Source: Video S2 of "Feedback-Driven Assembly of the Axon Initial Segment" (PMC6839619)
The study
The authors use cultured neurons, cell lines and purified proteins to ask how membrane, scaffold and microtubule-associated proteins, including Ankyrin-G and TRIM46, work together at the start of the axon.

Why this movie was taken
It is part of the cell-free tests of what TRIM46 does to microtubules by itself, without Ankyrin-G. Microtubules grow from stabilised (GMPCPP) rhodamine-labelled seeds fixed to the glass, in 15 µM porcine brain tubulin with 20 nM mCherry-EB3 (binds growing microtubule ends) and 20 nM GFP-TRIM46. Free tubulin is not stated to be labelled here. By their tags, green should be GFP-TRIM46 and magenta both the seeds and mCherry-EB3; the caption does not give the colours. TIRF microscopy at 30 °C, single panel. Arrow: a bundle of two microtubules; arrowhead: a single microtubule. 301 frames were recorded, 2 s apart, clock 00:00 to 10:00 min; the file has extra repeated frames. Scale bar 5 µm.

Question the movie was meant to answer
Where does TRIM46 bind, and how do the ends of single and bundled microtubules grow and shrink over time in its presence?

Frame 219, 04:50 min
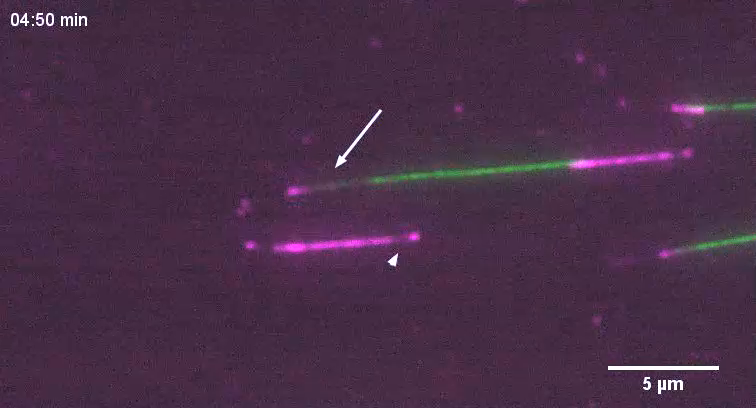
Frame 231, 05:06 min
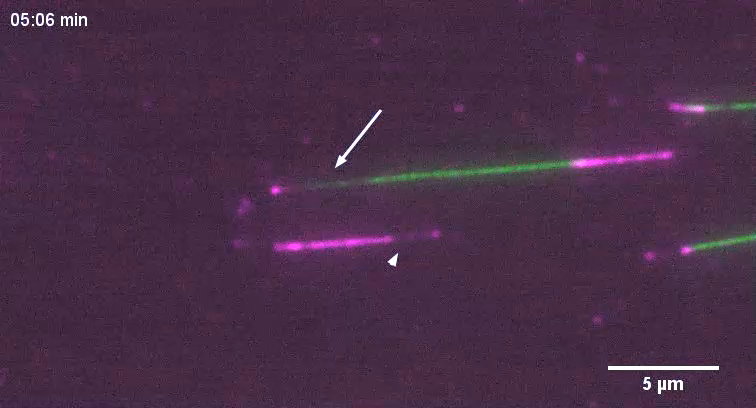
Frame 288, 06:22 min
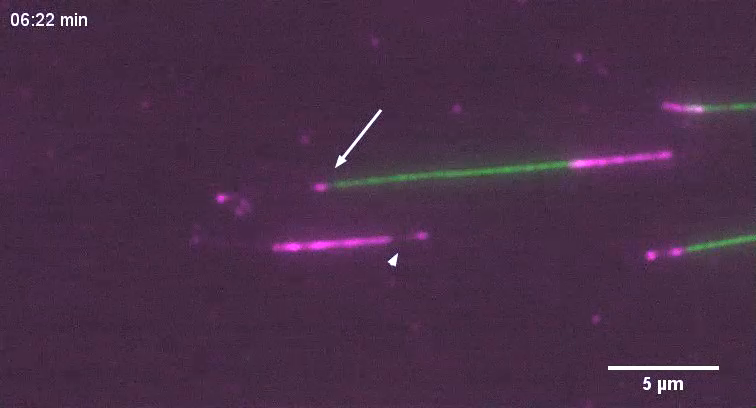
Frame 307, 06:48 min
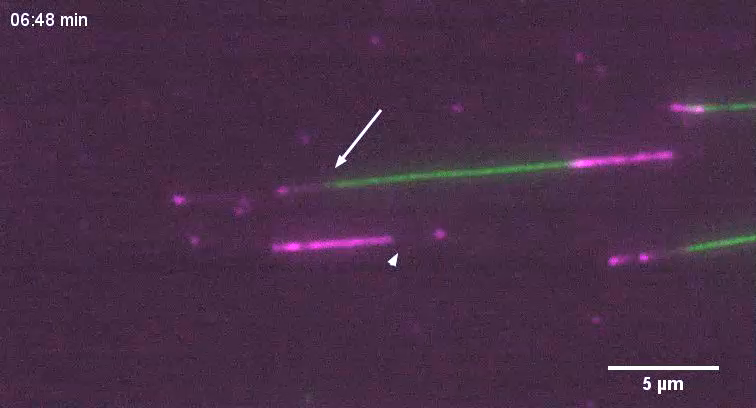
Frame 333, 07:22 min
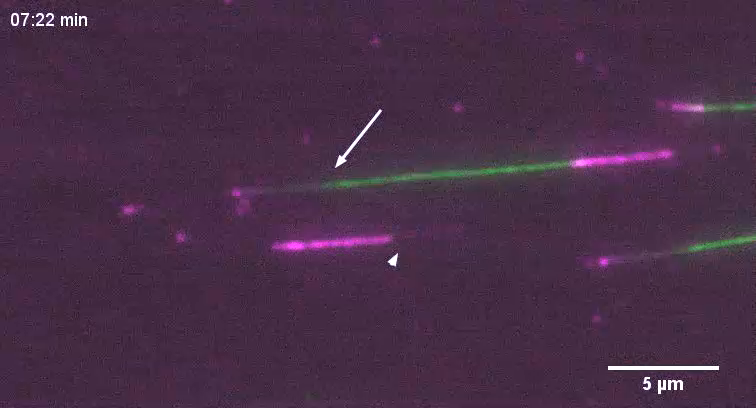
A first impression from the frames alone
The TRIM46 border and the rescue site move outward together, like a ratchet. Seen: until about 05:06 the dense border stays near its starting place, and rescues occur at or near it (01:40, 02:42, 03:44–03:54). After weak TRIM46 thickens over a long-lived paired extension (to 05:44), shrinkage stops about 1.5 µm farther out (06:00). After another paired period it stops about 2.7 µm beyond the starting border (08:10–08:38). Inference: lattice that survives long enough to load TRIM46 becomes the next stopping point, so the system could remember past growth. Sparse young coat gave mixed results: rescue at 05:28 and 07:32, but about 3 µm lost at lower right by 09:56. This hints at a density threshold. A shared lattice-age cause is possible.

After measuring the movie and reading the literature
TRIM46-coated microtubule pairs lengthen in steps
In one pair of microtubules, two of three long-lived side-by-side stretches that had loaded the linking protein TRIM46 became the new stopping place for later collapses, a stepwise lengthening that the source paper already reports and plots.

TRIM46 gathers where two microtubules lie side by side, and the paper says it helps a shrinking end start growing again. The first reader proposed that each newly coated stretch becomes the next stopping point, like a ratchet.

What cannot be tested comes first. Nothing available lacks TRIM46 or uses another crosslinker, so cause is inferred. In young overlap TRIM46 and pairing age rise together (r=0.89); ranking rescue sites by either gave 0.80 and 0.66 on seven events, which does not decide. Because both rise toward the seed, part of any match between stops and bright lattice is built in.

The steps are seen. On the arrowed bundle the dense border stays near one place for about 310 s, then moves out 1.6 µm and 1.3 µm. Seed edges do not drift. But only two of three long-lived overlaps became lasting steps: the first loaded and was then lost.

Rescues concentrate on loaded lattice. In two bundles, 17 of 24 rescues lay at half the mature coat or more, and 1 of 24 below a fifth, although 49 µm of such lattice was lost. Shifting hand-set endpoints changes the counts but not the order. On the right end of the single microtubule, 7 of 7 completed collapses regrew from the seed.

A strict rule fails. In the first collapse one microtubule was rescued at about half coat while its partner shrank through 3.6 µm of similar coat. Other rescues held at 0.39, 0.24 and 0.15. The half-coat contour lay within 0.5 µm of 11 of 14 stops on one bundle but 6 of 10 on the other, and barely reduced their scatter. Borders slip inward in both bundles. A comet that starts 1.6 µm inside the coat without GFP loss leaves a third microtubule possible. A chance that grows with loading fits better than a threshold, but that is inference.

The source paper already has the main result. Figure 5G shows this bundle, mirrored, with both outward steps in its kymograph, and the text says rescues lead to 'progressive elongation and stabilization', with delayed loading leaving ends dynamic. Supplementary Figure S5 was not available. The nearest other papers opened are MAP65 bundles, SSNA1 rescue sites and GMPCPP islands. What is left is the unequal fate of two partners and occasional backsliding, from one movie.

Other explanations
1) Pairing or lattice age alone (about 15%). For: r=0.89 with TRIM46; three young-overlap rescues at ages of 84, 90 and 91 s. Against: two rescues at 20 and 28 s; lattice at least as old was lost in the first collapse; AUC slightly favours TRIM46 (7 events, not decisive).
2) Pairing by any crosslinker (about 15%). For: MAP65-1 also limits loss in bundles (PMC3578873). Against: fresh overlap is paired but mostly lost, 13.0 µm with 3 rescues at 0.2-0.5 coat. Untested here; the paper's PRC1 comparison concerns AnkG recruitment in the text read.
3) Fixed density threshold or strict one-way ratchet (under 10%): losses at 0.37-0.57 overlap rescues at 0.15-0.49; border slips inward in both bundles; at lower right the rescue site 675@280 s did not hold and the next stops were 690 and 692.
4) Drift, bleaching, repeated frames (under 3%): fixed seed edges; fading does not push a border outward.
5) More than two microtubules (about 35%, a complication rather than an alternative): a comet starts at x=340 at about 562 s, 1.6 µm inside the coat, without GFP loss, while others sit at 250 and 310; a similar inner start at lower right, 715@170 s.

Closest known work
PMC6839619 (source; passages and Fig 5 opened): same bundle, same conclusion. Left over: per-site rescue against intensity and age, the partner that was not rescued, and border backsliding.
PMC3578873 MAP65 (passages opened): crosslinking raises rescue and limits loss in bundles, and the model protects parallel microtubules; different protein, larger mixed-polarity bundles, no gradual-loading step in what I read.
PMC8798045 SSNA1 (passages opened): stretches of a lattice protein can become stable rescue sites on single microtubules; no bundling.
PMC3260198 GMPCPP islands (passages opened): graded rescue chance with island size and composition; a nucleotide analogue, not a crosslinker.
PMC7280784 and PMC6616649: abstracts only.

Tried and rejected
Fixed density threshold: lost and rescued values overlap. Contour as predictor of the stop: weak, p=0.027 and p=0.068, scatter hardly reduced. Age against TRIM46: r=0.89, 7 events. Within-collapse ranking: no power, since brightness rises inward. TRIM46 braking of shrinkage: 13-24 µm/min on three loaded stretches, 61 on one sparse paired stretch, 31-34 on single lattice; hand-set endpoints, suggestive only. EB3 lattice signal as a microtubule counter: dense coat 2-5, young pairs about 8, single 2.7, unusable. First deduplication gave 304 frames and was replaced.

